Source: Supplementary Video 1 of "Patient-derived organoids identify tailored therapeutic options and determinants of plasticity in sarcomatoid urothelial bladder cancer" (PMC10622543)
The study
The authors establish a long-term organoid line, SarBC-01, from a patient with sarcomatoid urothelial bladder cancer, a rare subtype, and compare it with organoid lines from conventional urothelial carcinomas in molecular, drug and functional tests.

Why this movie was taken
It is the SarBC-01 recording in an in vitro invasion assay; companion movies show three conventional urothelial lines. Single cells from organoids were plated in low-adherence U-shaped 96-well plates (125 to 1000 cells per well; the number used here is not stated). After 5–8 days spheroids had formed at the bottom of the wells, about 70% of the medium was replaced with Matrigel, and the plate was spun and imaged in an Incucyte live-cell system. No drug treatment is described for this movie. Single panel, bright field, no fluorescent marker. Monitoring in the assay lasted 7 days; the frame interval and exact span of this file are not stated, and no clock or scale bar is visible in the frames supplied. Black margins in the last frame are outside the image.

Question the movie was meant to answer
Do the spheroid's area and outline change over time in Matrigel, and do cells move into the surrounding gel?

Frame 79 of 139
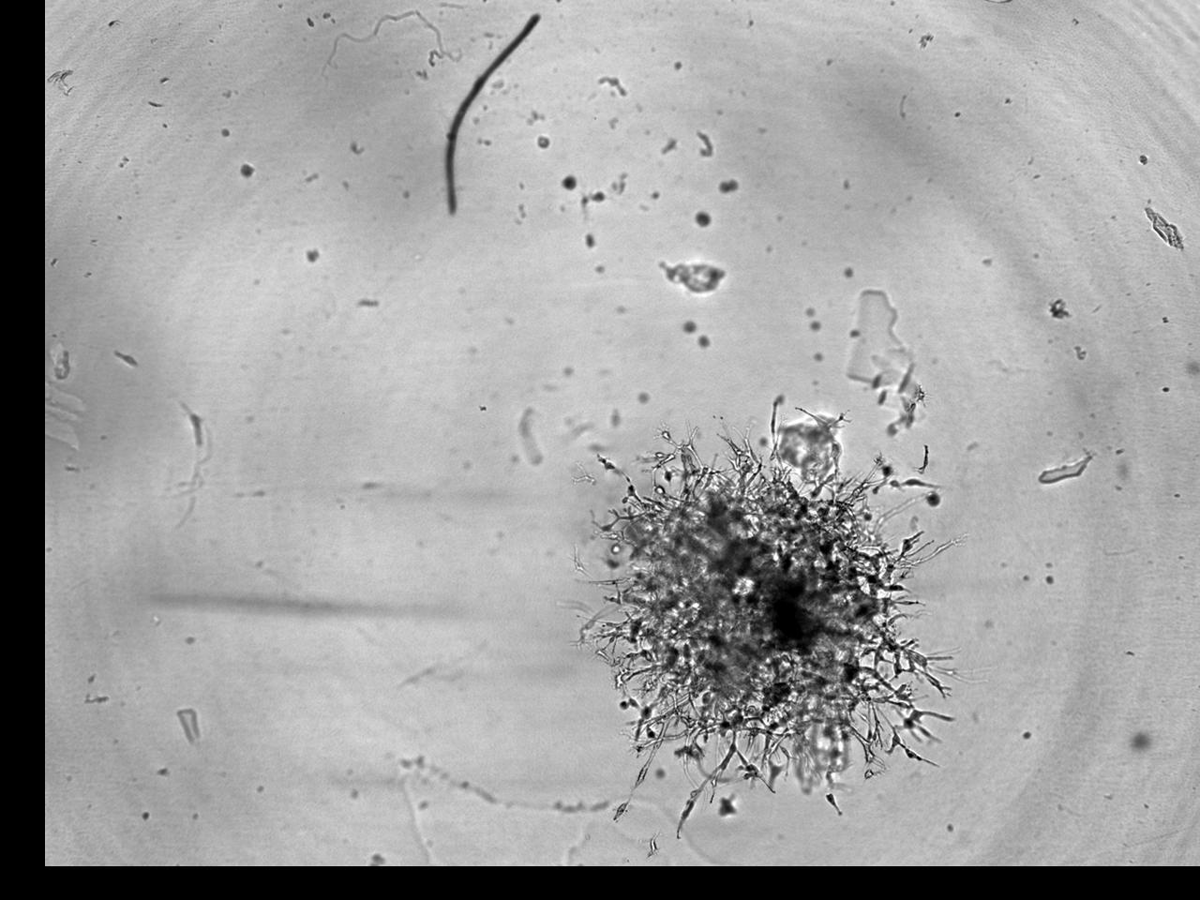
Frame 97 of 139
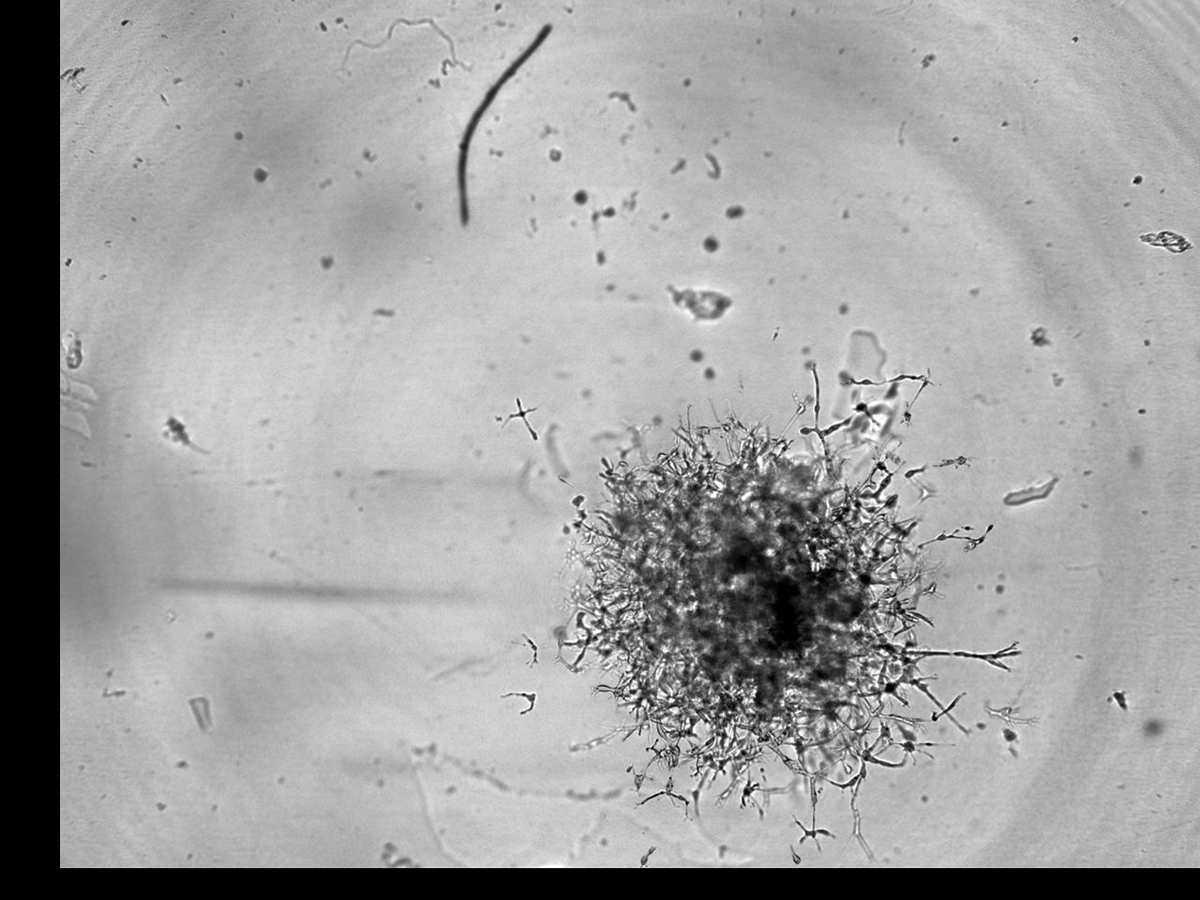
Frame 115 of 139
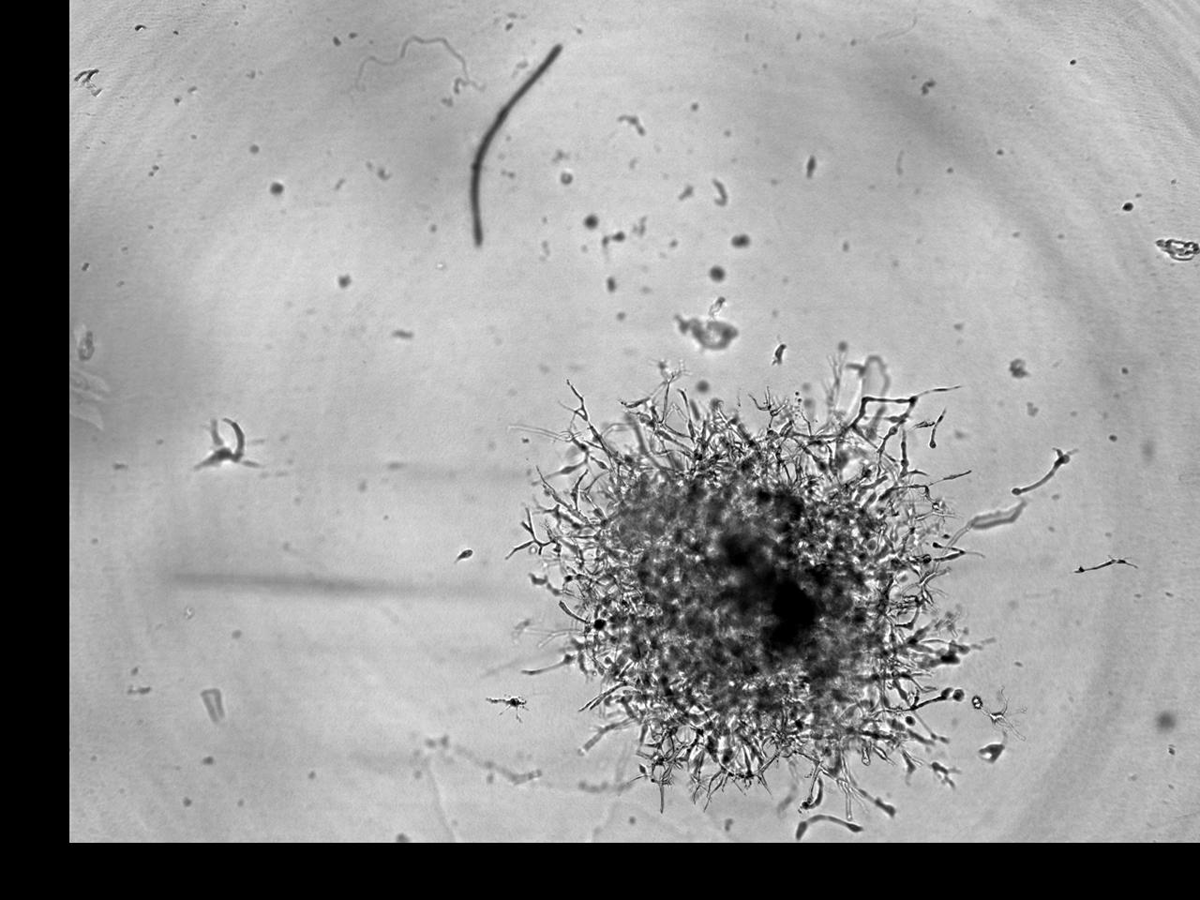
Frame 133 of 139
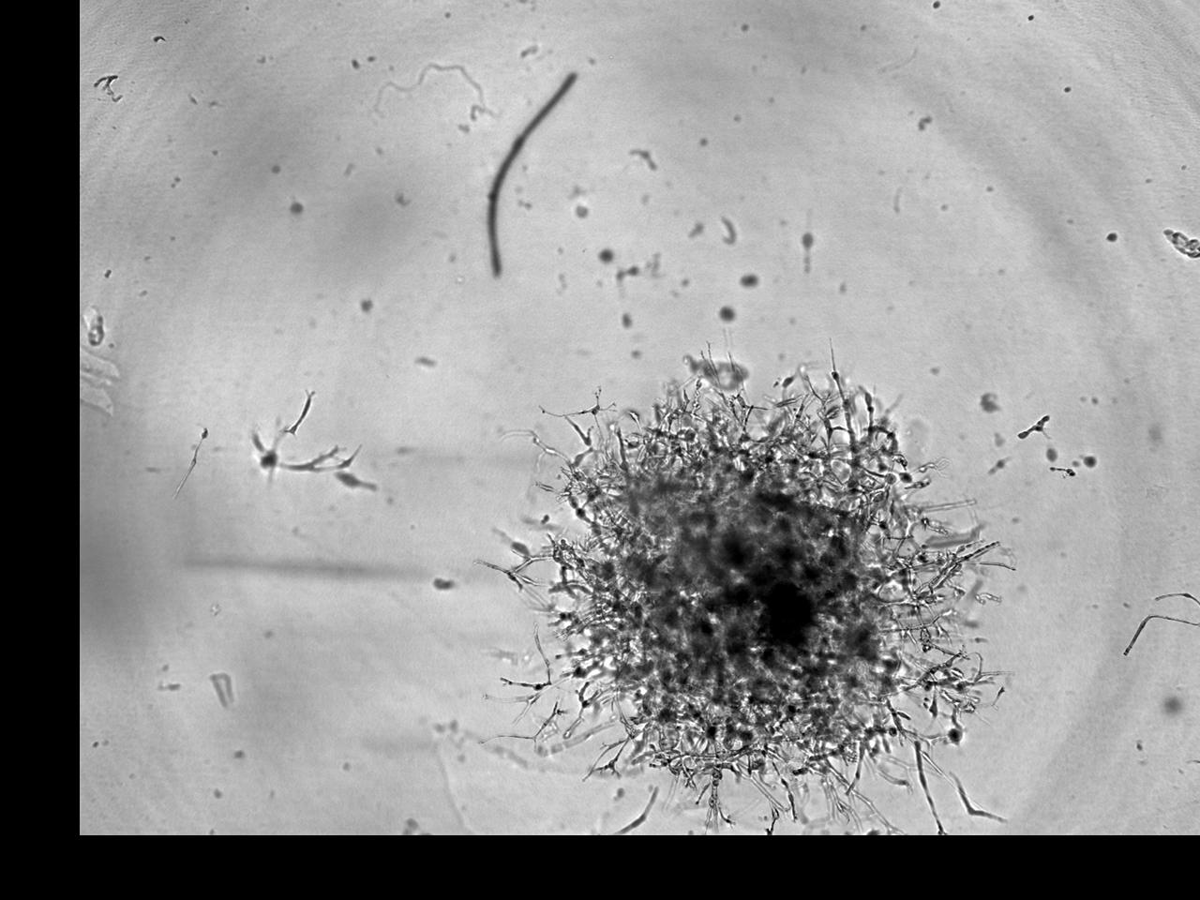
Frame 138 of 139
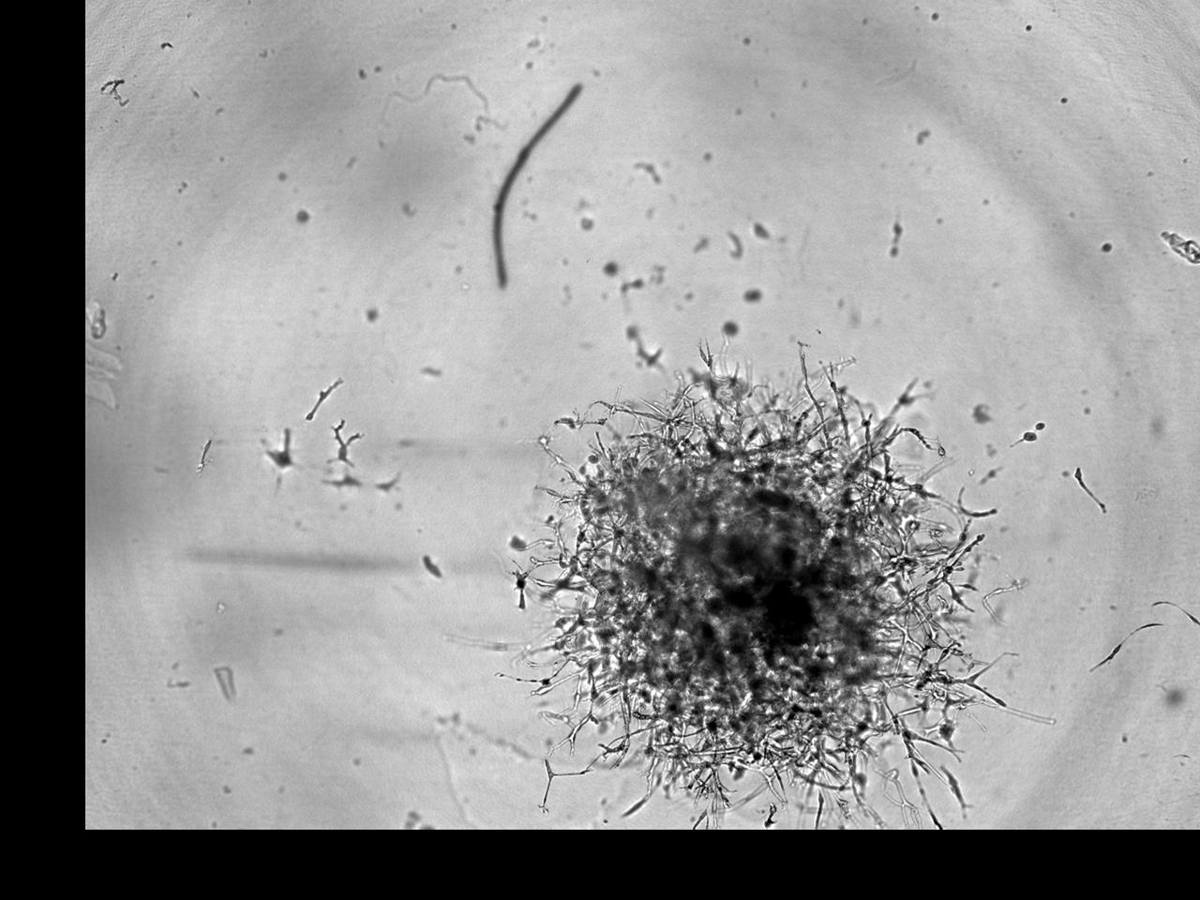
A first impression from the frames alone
A single escaped cell may found a colony of about six bodies, with repeated compact stages. One rounded cell at frame 75 is followed by two cells, and about six separate bodies occupy the same area at frame 138. The group is compact at frames 94–98 and again at 115–118, with a dark rounded arm at 122 followed by two small spindles by frame 126. These stages are spaced by roughly 20–25 frames. If the file spans the stated 7-day assay evenly, which is not confirmed, that interval would be near one day, compatible with successive division rounds. Compaction may thus partly mark mitosis instead of only contraction. If so, a lone cell proliferates in Matrigel without its spheroid, which resembles micrometastatic outgrowth.

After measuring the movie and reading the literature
One escaped tumour cell grows into a group
In one recording, a single cell that left a sarcomatoid bladder cancer spheroid was followed across the gel, divided in two and probably gave rise to a loose group of about six cells, but the group's periods of bunching up were not matched to cell division.

A full lineage test cannot be run on this movie: it has one plane and no nuclear marker. What follows rests on one group in one recording.

Most invasion assays score how far a spheroid spreads. The question here is whether a cell that leaves can also grow alone. The area around a faint fibre loop, far left of the spheroid, is free of cells in frames 52-60. One cell enters from the spheroid side at 61 and is followed in every frame to the loop. At frame 75 it is one round dark body; one frame later there are two cells. They move apart and meet again at 83-84. The loop is drawn straight and is gone by about frame 92 as the cells bunch up; that the cells reel it in is untested.

The group then spreads into four to six linked bodies at 104-120, one arm divides at 122-125, and about six bodies are present at 138. Only 2 of the 5 divisions needed were seen cleanly. I saw no outside cell join before about 123; later, or from another plane, one entrant cannot be excluded. Growth from a lone founder is therefore likely, and strict clonality of all six is not shown. Integrated darkness rises 6- to 8-fold, but it changes with shape and focus, so it is weak support.

The claim about compact stages does not hold up. The stage at 93-97 is compact; 115-118 is only a tight core. Neither shows a split (0 of 2), and both clean divisions fall outside them. Two stages give one interval, not a rhythm. A neighbour cell rounds at 121 and 127 without dividing, and stays single through 138.

The frame interval is unstated. Fig. 2f points are about 2 h apart, but only 2 of 6 files fit that spacing with the stated spans. At 2 h the doubling of about 20-25 frames would be 40-50 h, near the 2.49-day bulk doubling time; over 7 days it would be 24-30 h.

Repeats are partial. A second lone cell on the right becomes two bodies, without a clean division seen. In the DMSO movie a chain of about three bodies grows into a cluster; no companion movie shows a single founder. The paper plots spheroid area and does not describe this in the passages read. Growth and coalescence in Matrigel appear in an abstract on other tumours (not opened). This is a documented but ordinary case; "micrometastatic outgrowth" is an analogy only.

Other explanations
1. Other cells joined. For: cells arrive from the spheroid from frame 116, small defocused dots pass at 94-96, gel is deep and single-plane. Against: object lists and stabilised views show none merging between 62 and about 123 while bodies rise to 4-6; the dots move off. As main source: 0.08; one late entrant: 0.25.
2. One or two branched cells counted as several. For: arms look like cells in 104-119. Against: bodies are physically separate at 76-82 and at 125-138. 0.05.
3. Compact stages are mitotic rounds (first reader). For: more bodies after 93-98 than before, so hidden division there is possible. Against: 0 of 2 stages show a split, the clean divisions at 75 and 122 fall outside both, one interval only. 0.1.
4. Focus or spreading explains the rise in darkness. For: the darkness value doubles at one division and dips on compaction, and bodies change plane. Against: the count of separate bodies rises independently. As sole explanation of growth: 0.05; as part of the 6- to 8-fold value: likely.

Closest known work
Only the source paper, PMC10622543, was opened: same movie, invasion and bulk growth; no single-cell lineage. Leads seen only as search abstracts, not opened: PMC5338862, melanoma cells in 3D Matrigel migrate and coalesce and breast tumour lines grow as clonal aggregates; same growth and rejoining in Matrigel, differs in tumour type. PMC4872764, fibrosarcoma and breast cancer cells divide in 3D collagen, often staying elongated; same division in matrix, and it suggests rounding undercounts mitoses. PMC6995242, time-lapse of cells leaving microcarrier spheroids. PMC8242012, cell-cycle reporter time-lapse of single metastatic cells. What is left as new is only the case: one lone sarcomatoid urothelial cell, one group.

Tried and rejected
Integrated darkness as a division clock: shape-dependent, doubles at one division, dips in compaction. Full-period darkness curve: frames 88-101, 133, 135, 136 contaminated by the dark margin. Rounding as a mitosis marker: 2 of 4 events did not divide. A division at about 132-138 on the right: possible, not resolved. A complete lineage tree: not achievable through the overlap at 88-104. Frame interval from companion frame counts: 2 of 6 files match 2 h. No related paper was opened because the call limit was reached.

